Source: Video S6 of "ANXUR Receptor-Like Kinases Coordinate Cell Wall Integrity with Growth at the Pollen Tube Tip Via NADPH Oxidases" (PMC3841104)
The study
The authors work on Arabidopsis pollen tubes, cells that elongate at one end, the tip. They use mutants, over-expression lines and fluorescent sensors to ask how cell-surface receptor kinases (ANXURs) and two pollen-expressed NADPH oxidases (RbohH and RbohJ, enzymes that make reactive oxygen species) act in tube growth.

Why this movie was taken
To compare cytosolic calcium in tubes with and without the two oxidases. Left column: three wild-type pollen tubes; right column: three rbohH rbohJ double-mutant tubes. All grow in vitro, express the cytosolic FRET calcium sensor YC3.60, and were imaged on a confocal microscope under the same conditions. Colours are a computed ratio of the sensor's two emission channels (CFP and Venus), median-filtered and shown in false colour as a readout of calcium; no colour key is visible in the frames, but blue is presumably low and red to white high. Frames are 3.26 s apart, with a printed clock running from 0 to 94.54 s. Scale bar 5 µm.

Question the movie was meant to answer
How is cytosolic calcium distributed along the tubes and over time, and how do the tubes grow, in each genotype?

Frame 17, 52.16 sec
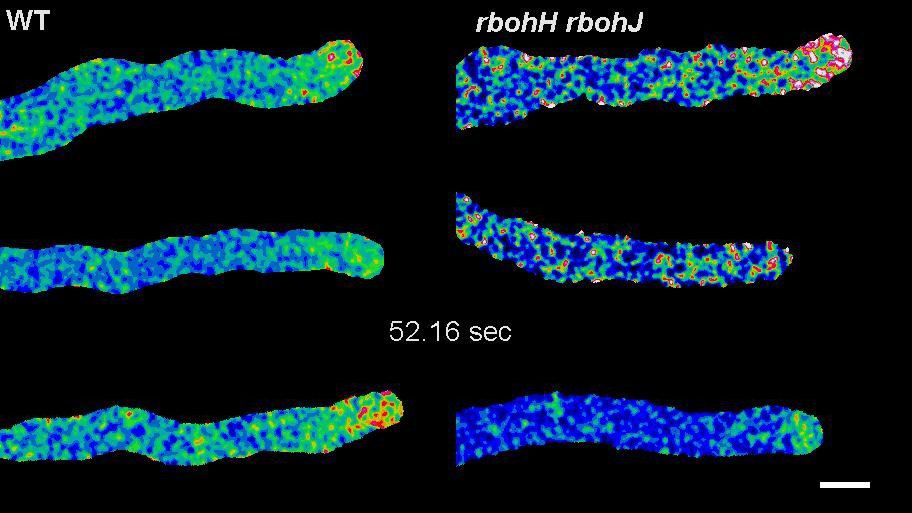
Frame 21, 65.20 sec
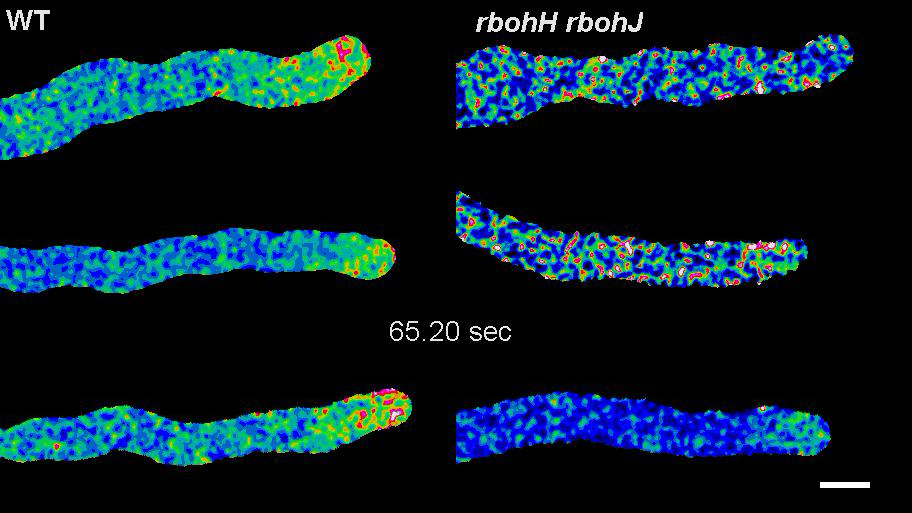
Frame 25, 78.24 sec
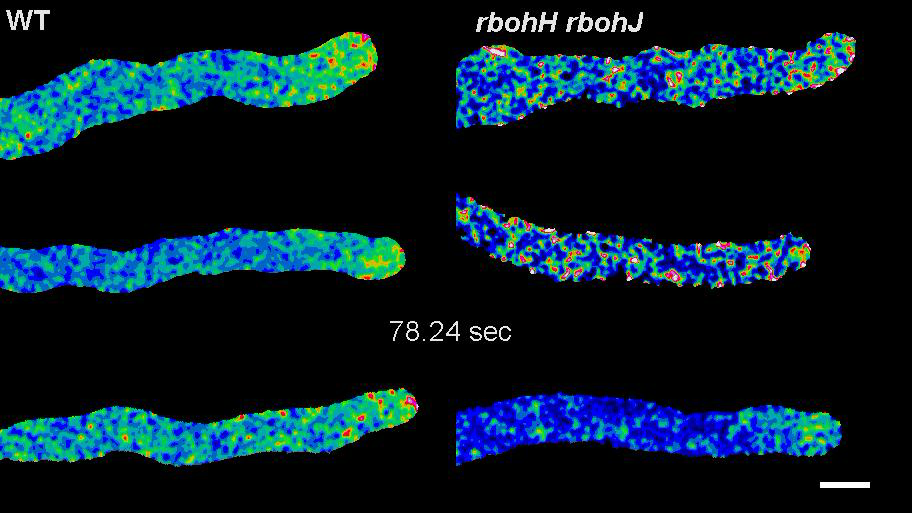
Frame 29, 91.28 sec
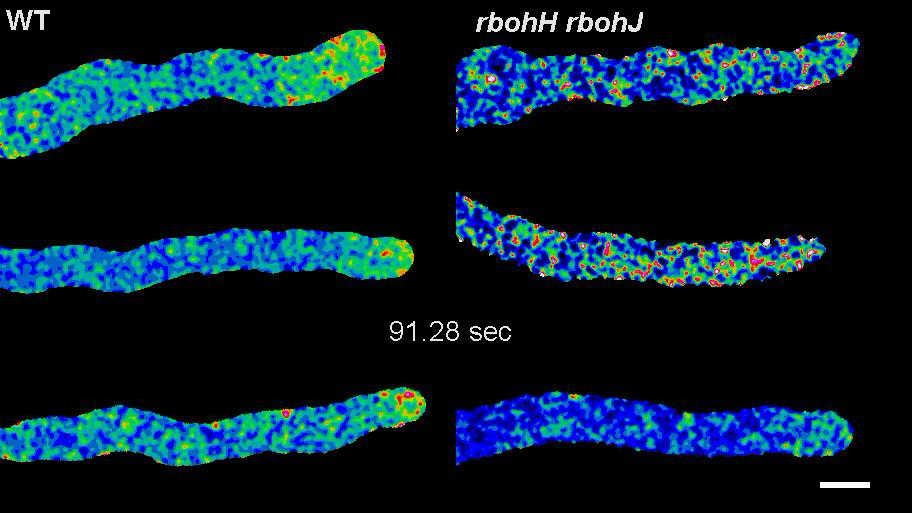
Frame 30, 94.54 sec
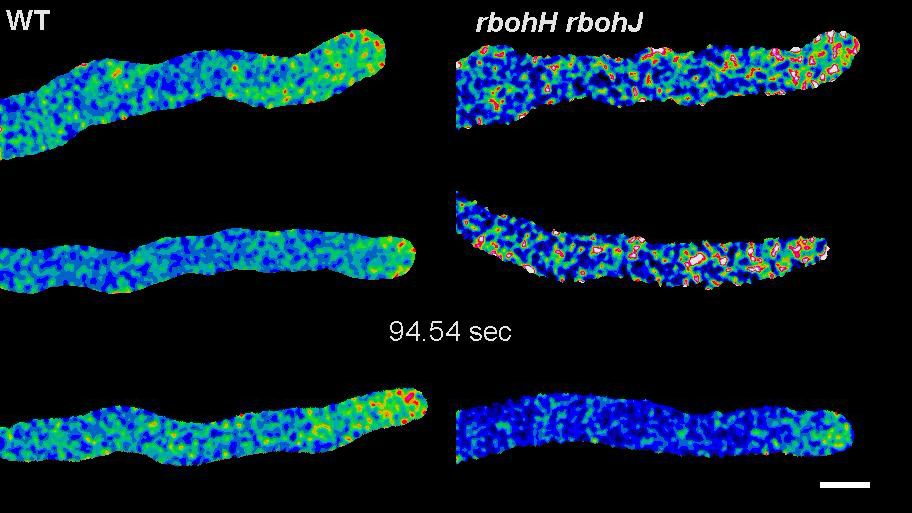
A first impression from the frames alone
Nearly stalled mutant tip fires repeated all-or-none-looking calcium flares at short, fairly even spacing. Seen: the YC3.60 ratio rises across the apex at 52.16, 58.68 (weaker), 68.46, 74.98-78.24, 84.76 and 94.54 s. Between flares the apex is near shank level, while the tip barely advances. Each flare rises and collapses within one or two frames, roughly every 6-10 s. Known: arrested wild-type Arabidopsis tubes also spike, about every 17 s [PMC5853864]. Inference: this apex may behave as a relaxation oscillator, in which channel opening and clearance cycle without a standing gradient. If the shorter spacing is real, ROS from the oxidases might normally set channel refractoriness or clearance. The spacing is close to the sampling interval, so aliasing is possible.

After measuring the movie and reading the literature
Slowing mutant pollen tip shows brief calcium flares
In one of three filmed pollen tubes lacking two ROS-producing enzymes, the tip's steady calcium-sensor signal broke up into six brief, uneven flares as growth slowed; a regular rhythm, a cause in slowing and a role for the missing enzymes are all untested or unsupported.

A growing Arabidopsis pollen tube holds a steady calcium gradient at its tip. Does a tube lacking RbohH and RbohJ replace it with rapid, even, all-or-none flares?

First, what cannot be shown. There is no stalled wild-type tube, no raw Venus or CFP, and only one frame per 3.26 s. So cause, mechanism and any comparison of spacing with wild type are untested.

What is seen: six flares in one of three mutant tubes, and none in three wild-type tubes, which never stalled. The apex of the upper mutant tube peaks at frames 17, 19, 22, 24-25, 27 and 30 and returns to shank level between; all seven high frames exceed noise. Its independent halves rise together (r=0.95), its dimmest pixels rise too, and the shank stays steady. Speckle noise is therefore excluded; a channel artefact is unlikely but possible. Advance falls from about 5-6 to 1.0-1.6 µm/min, and the level between flares drops.

The rhythm does not survive. Shuffled values are as even in a quarter of trials; the 8.4 s peak is marginal in the hand-picked window (P=0.04) and absent overall (P=0.42); faster periods would alias to it. Heights are graded, three of six large. The oscillator and refractoriness ideas have no support here.

The link to slowing is one of two. A second mutant tube halts completely without coherent flares, then fluctuates more while growing fast (rho=+0.68). In the flaring tube the ratio does not follow advance frame by frame, and its variance rise is only P=0.04 when the change point is scanned. The arrested wild-type bulge in Video S5 is flat.

The paper already reports that the mutant gradient can be steep and abolished seconds later, with variance data for 30 tubes. It does not describe flares in a slowing tube. Figure 7B seems to show this tube at frame 8, yet its plotted trace, digitised by eye, does not match it (r=0.13), while the wild-type plot matches its movie (r=0.90).

The nearest known result is in wild type: on arrest, baseline tip calcium falls and large, initially fast spikes begin, averaging 17.2±5.0 s (PMC5853864). I put arrest-type spiking in this tube at about 45%, and the mutant's reported instability without any role for stalling at about 40%; the data do not separate them. What is left as new is small: one tube without both oxidases that flares while slowing. Fast imaging of stalled tubes of both genotypes, with both channels kept, would decide.

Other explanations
(1) The mutant's unstable gradient as the paper reports it, independent of stalling: about 40%. For: n=30 mutant tubes with raised variance; M1 already has larger common-mode variance while fast (0.014-0.032; WT at most 0.010), and M2 fluctuates most while growing. Against: M1's late variance rise and fall of troughs to shank level coincide with slowing. The two accounts may combine and the data do not separate them. (2) Artefact of a low-signal ratio, focus or channel timing at the apex: about 10%. For: raw channels absent, noisy ratio. Against: 10th percentile follows the mean (r=0.94), apex area only weakly (r=-0.25), shank steady. (3) Relaxation oscillator with ROS-set refractoriness: about 5%. For: lag-1 autocorrelation -0.49 late. Against: spacing no more even than shuffled order, graded peaks, aliasing, no stalled-WT comparison. Speckle noise alone is excluded.

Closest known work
PMC5853864 (Damineli 2017, opened at passages) is nearest: wild-type Col-0, YC3.6 every 4 s; on arrest the baseline falls and high-amplitude tip spikes appear, 17.2±5.0 s (n=6), starting fast. Same: baseline loss and tip spikes with slowing. Differs: wild type, longer records, measured period. PMC3841104 (source, opened): same movie and mutant, reports unstable gradient. What is left as new: one tube without RbohH and RbohJ showing such flares while slowing. PMC11591785 (opened at passages): RALF4 arrest lowers tip Ca2+; cites Lassig 2014 (not opened) on NAD(P)H oxidases damping growth-rate oscillations. PMC9810639 (opened at passages): cites reduced Ca2+ spiking in anx1/2. PMC2705041 (Iwano 2009) and PMC4001369 (Kaya 2014) could not be opened, so an earlier report there is not excluded.

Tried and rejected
Speckle noise: rejected by coherent halves and steady shank. Wider noise at a dim apex: not favoured, low percentiles rise too. Even rhythm: not supported. All-or-none: graded. General link of slowing with flares: fails in M2. Flares tied to growth steps: r -0.17 to 0.11. My earlier statement that M1 is the only fluctuating mutant tube: narrowed, since M2 has weaker coherent fluctuations late. Already plotted in Fig 7B: trace does not match.

